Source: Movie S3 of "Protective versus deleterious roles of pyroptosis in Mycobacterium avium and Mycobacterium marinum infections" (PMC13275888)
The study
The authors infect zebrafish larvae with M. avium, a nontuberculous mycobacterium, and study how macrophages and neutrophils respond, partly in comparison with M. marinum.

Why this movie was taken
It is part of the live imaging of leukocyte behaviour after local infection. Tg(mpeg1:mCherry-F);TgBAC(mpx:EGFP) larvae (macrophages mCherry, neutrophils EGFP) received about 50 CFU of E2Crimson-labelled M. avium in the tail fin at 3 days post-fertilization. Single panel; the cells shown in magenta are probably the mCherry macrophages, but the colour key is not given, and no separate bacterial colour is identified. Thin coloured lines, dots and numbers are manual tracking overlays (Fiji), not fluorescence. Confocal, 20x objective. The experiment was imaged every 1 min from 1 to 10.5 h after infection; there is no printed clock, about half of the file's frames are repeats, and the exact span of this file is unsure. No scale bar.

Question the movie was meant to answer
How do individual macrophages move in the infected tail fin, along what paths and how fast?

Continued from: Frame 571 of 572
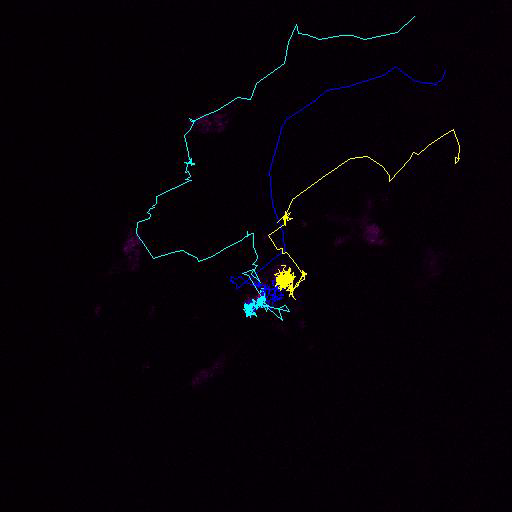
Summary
Macrophages crawl through the fin by growing competing protrusions, committing to one and pulling the body after it, probably by actin-driven extension and rear contraction. One frame is one minute, and frame 1 is about 1 h after infection, so the file covers the whole session. At frame 1 the infection focus is mainly neutrophils around bacteria, with macrophage cell 3 on it. By frame 21 the first recruit reaches a rounded neutrophil and encloses it by frame 23; it and cell 3 then stop travelling. Cell 4 arrives by frame 67, circles the cluster, wraps a neutrophil without keeping it and leaves by frame 163; cell 6 touches the edge and departs (frames 123-139). Cells 5, 7 and 9 join by frames 163, 249 and 305. Cells 5 and 7 stay confined within tangled tracks to the end, while cell 9's track stops by frame 357. Most later visitors, including cells 10 and 13-16, turn away or leave. Macrophages meet a departing neutrophil and it breaks up (frames 396-408); another slips out of their grasp (frames 430-433). The cluster's last neutrophil loses its EGFP by about frame 524, and the fast cells of the final minutes are newly arrived neutrophils. Neutrophils and bacteria are identified from companion movies of the same larva (S1, S2, S4).

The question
The movie answers this largely. Paths are clear: macrophages alternate fast, stretched runs with pauses, reversals and sharp turns. Some converge on the cluster and switch to local jitter (cells 5 and 7, frames 163-571), some inspect it and leave (cell 4, frames 67-163), and others make excursions without joining (cell 15, frame 427). Several approach directions favour a local attractant, although partly shared routes leave room for tissue guidance. With a rounded neutrophil as ruler, runs cover about 0.3 to 1.5 diameters per minute, whereas cells 5 and 7 stay within about one diameter for hours. If that diameter is near 10 µm, runs are roughly 3-15 µm per minute, but without a scale bar this is only a guess. In earlier work macrophages migrated more slowly in M. avium than in M. marinum infection (PMC9890051); this movie alone cannot test that. Late retention rests largely on the tracks, because the cells beneath are faint.

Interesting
First, arrival does not ensure retention: cell 4 explores extensively yet leaves, whereas cells 5 and 7 stay. Cell 5's track sits on the bacterial clump (frames 266-364) and cell 7's on a rounded neutrophil, so having a target may be what holds them. The overlap is clear, the cause is not. Tracking with the bacterial and neutrophil channels, against mock injection, would test it.

Second, neutrophils meet different fates on contact. A rounded one is enclosed within about three minutes (frames 20-23), one is wrapped and released (frames 101-107), one fragments (frames 396-408), and a motile one escapes a macrophage ring (frames 430-433). A rounded, perhaps dying or infected state may invite uptake. I am confident of the first engulfment, less of what broke up the third. Death reporters and three-dimensional imaging across many encounters would test it.

Third, the cluster dims from frame 1 to 571, although bright macrophages such as cell 16 still enter. Much of the early signal there was faint neutrophil signal, and the neutrophils disappear; macrophage reporter loss, lytic death, depth change or bleaching could add to it. I am sure of the dimming, not of the cause. Full z-stacks and a membrane-permeability dye, with and without pyroptosis blocked, would separate these.

